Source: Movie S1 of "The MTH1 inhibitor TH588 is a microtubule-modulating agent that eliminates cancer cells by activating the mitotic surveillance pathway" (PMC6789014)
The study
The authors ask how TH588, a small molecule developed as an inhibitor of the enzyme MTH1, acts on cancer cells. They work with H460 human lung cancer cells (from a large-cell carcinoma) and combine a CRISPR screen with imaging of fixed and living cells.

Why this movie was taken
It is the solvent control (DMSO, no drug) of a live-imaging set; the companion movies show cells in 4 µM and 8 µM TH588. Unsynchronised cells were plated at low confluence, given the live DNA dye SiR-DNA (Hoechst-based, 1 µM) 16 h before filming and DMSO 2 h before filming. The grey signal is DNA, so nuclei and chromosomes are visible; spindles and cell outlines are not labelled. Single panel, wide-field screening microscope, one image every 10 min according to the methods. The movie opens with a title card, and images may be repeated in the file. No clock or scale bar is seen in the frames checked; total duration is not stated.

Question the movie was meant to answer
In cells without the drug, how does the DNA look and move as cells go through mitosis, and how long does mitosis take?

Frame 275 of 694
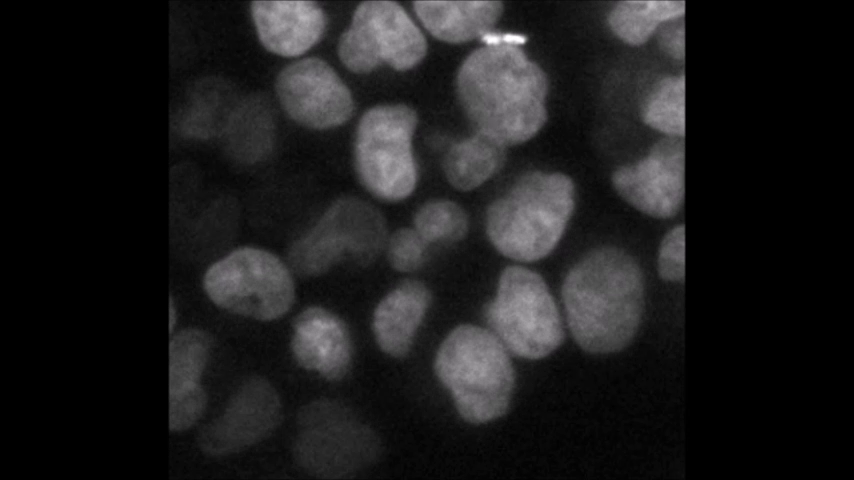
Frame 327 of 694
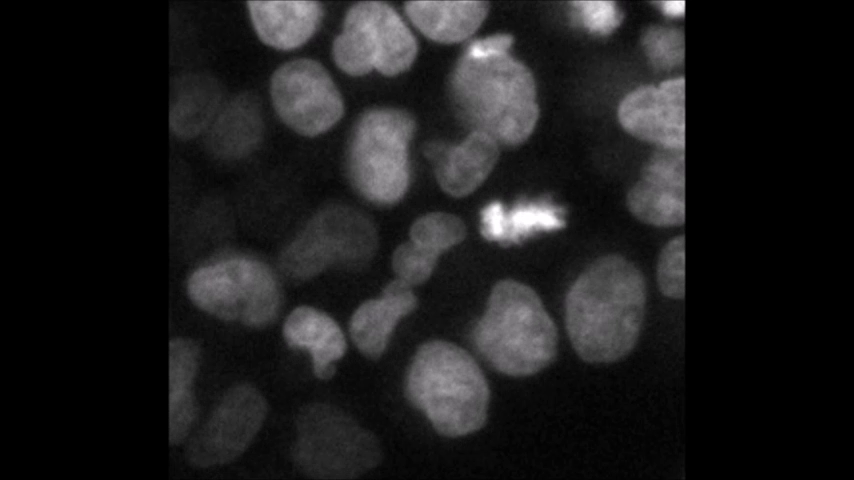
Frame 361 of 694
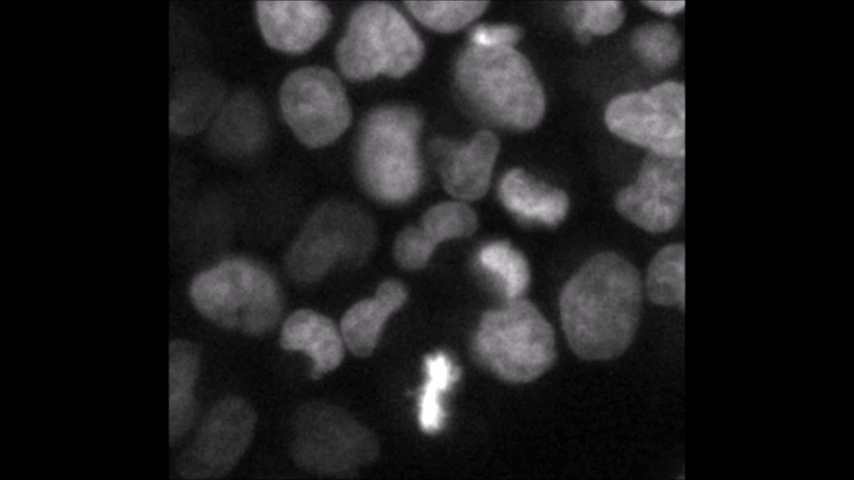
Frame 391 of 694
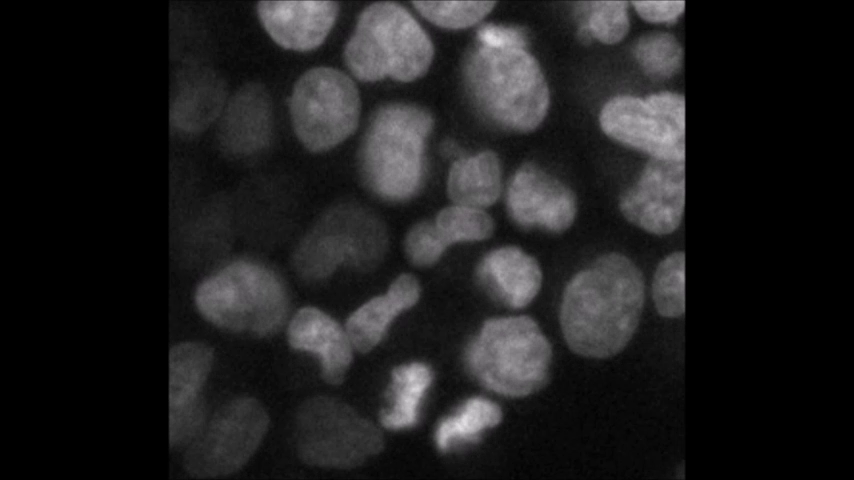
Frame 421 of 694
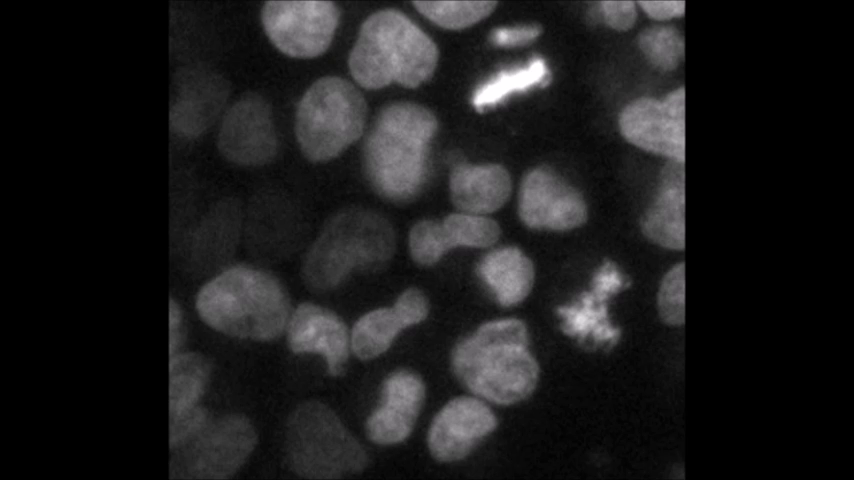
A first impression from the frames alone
Untreated interphase nucleus slowly pinches off a small rounded lobe hours after a clean anaphase. The frames show two compact sets without bridging DNA at frame 237. One daughter then elongates (275-336), becomes head-and-tail shaped (355-435), and narrows between the parts until a small round body sits beside the main nucleus (513-691). The constriction develops over many hours in interphase, so it does not look like a chromosome left out at anaphase. A snapshot at the end would probably be scored as a micronucleus. Inference: slow envelope remodelling, actomyosin or microtubule squeezing, weak lamina, or an unseen fine chromatin tether could drive it. This matters for the drug study because micronucleus counts could include lobes made this way.

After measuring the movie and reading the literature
A daughter nucleus grows a necked side lobe
In one undrugged lung cancer cell, a daughter nucleus that looked normal after division pushed out a round lobe holding about a quarter of its DNA within four to six hours and kept it to the end of the film, but nothing shows that the lobe ever separated.

Two parts of the claim do not hold. Separation of the lobe cannot be tested in this film, and the neck does not steadily narrow over many hours. What is real, in one nucleus, is the growth of a large lobe in interphase.

The cell below left of centre divides cleanly at frame 225. Its inner daughter reforms as one smooth oval. In near-consecutive images that oval gains a shoulder, then a round head with a notch. At the stated 10 min per image, the head appears about 4 h after anaphase.

DNA accounting shows where the lobe came from. The whole nucleus holds 214-229 units before and 214-231 with the lobe at 355-415. The lobe was made from this nucleus, not by a neighbour drifting over it. Cutting at the neck in 24 of 24 frames gives a lobe share of 0.21-0.31, median 0.26, with no trend of note. That is too much for one stray chromosome. With 0.54-0.70 of the body's diameter, the lobe is also above the usual micronucleus size limit of about one third (established knowledge), so the micronucleus-scoring worry is weak.

The neck is narrowest early, 18.7-22 px at 355-415, and 20-35 px later. Evidence the other way: at a strict threshold several late frames are narrower, and the dip between body and lobe deepens to 0.71-0.80. But the dip returns to about 1.0 at 615-635, and sister nuclei known to be separate give 0.65-1.00, so this wide-field test cannot decide.

The shape is not unique to this nucleus. By eye and unblinded, about 4 of about 20 followed daughters develop a waist or head-and-tail shape. Only the target keeps a round necked lobe for most of a day. The first dumbbell broadens to a notched nucleus, and the target's sister grows and loses a tail. No matching necked lobe was seen in 2 of 2 drugged films, which are not untreated replicates.

The cause is untested: no envelope, lamina, cytoskeleton or cell border is labelled. The SiR-DNA dye, known to disturb chromosomes, is in every cell.

The source paper's searched text, Fig 2 and Fig S2 do not report lobes; the DMSO strip ends at 120 min. The nearest known result is HeLa buds formed by protrusion long after apparently normal mitosis, 147 of 344 under hydroxyurea. Nuclear blebs also form within 12 h of mitosis and persist or are reabsorbed. What is left as new is a cell line and one DNA share: a known kind of event, of low interest.

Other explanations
(a) Late true separation into a detached body: about 10%. For: valley 0.71-0.80 and strict-threshold neck 5.5-15.5 px in several late frames. Against: the valley returns to about 1.0 at 615-635, the half-maximum neck is broad, and the lobe never moves away. A z-stack or envelope label is needed and does not exist here.
(b) Separate nucleus or debris overlapping: under 3%. Against: continuous emergence, conserved DNA.
(c) Piece from the dumbbell nucleus touched at about 301-345: about 2%. Against: the dumbbell keeps both lobes, and the target's total is unchanged.
(d) Hidden fine bridge or laggard seeding the lobe: about 5%. Against: no bridge at 225-237, a smooth oval for about 3 h, about 26% of the DNA. A fine bridge is below wide-field detection.
(e) SiR-DNA or light stress as a contributor: untested, since every cell carries 1 µM dye; it overlaps with all of the above.
(f) A bent nucleus turning in projection: may alter apparent width (the third lobe is out of focus) but does not explain the whole sequence.

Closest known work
Nearest: PMC2851613 (opened). HeLa H2B-GFP time-lapse; buds generated long after apparently normal mitosis by protrusion of the interphase nucleus were 147 of 344 buds (43%), and bud-to-micronucleus conversion was rare. Same: clean mitosis, then interphase bud. Differs: hydroxyurea, HeLa, no DNA share quoted in the passages read. Left as new: only the cell line and the measured DNA share (about 26%, n = 1).
PMC13761373 (opened): nuclear blebs typically form within 12 h of mitosis, then persist or are reabsorbed. Differs: MEF and HT1080; blebs of that kind are described as DNA-poor (abstracts), while this lobe has 0.90 of body density.
PMC3206950 (opened): interphase micronuclei by budding with cytoplasmic blebs, COLO 320DM; minutes, thin stalk.
PMC11647624 (abstract only): vimentin at nuclear concavities in breast cancer cells; possible mechanism.
PMC10509460 (opened, one passage; abstract) and PMC5962532 (abstract only): SiR-DNA causes anaphase bridges and DNA damage responses.

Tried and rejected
Overlap tracking merged the target with neighbours. A maximum-projection valley was insensitive and was replaced by a mean profile with a sister-contact control, which did not discriminate. Two-seed watershed lobe shares failed (0.02-0.09) in 9 late frames and were replaced by a cut at the neck, 24 of 24 usable. Frames 425-455 and 575 were left out because neighbours merged. The population solidity survey is unusable: dim nuclei and the grey S2 background break the threshold. Seeds were hand-placed. Duplicate frames were recognised and the transition at 665-668 avoided.

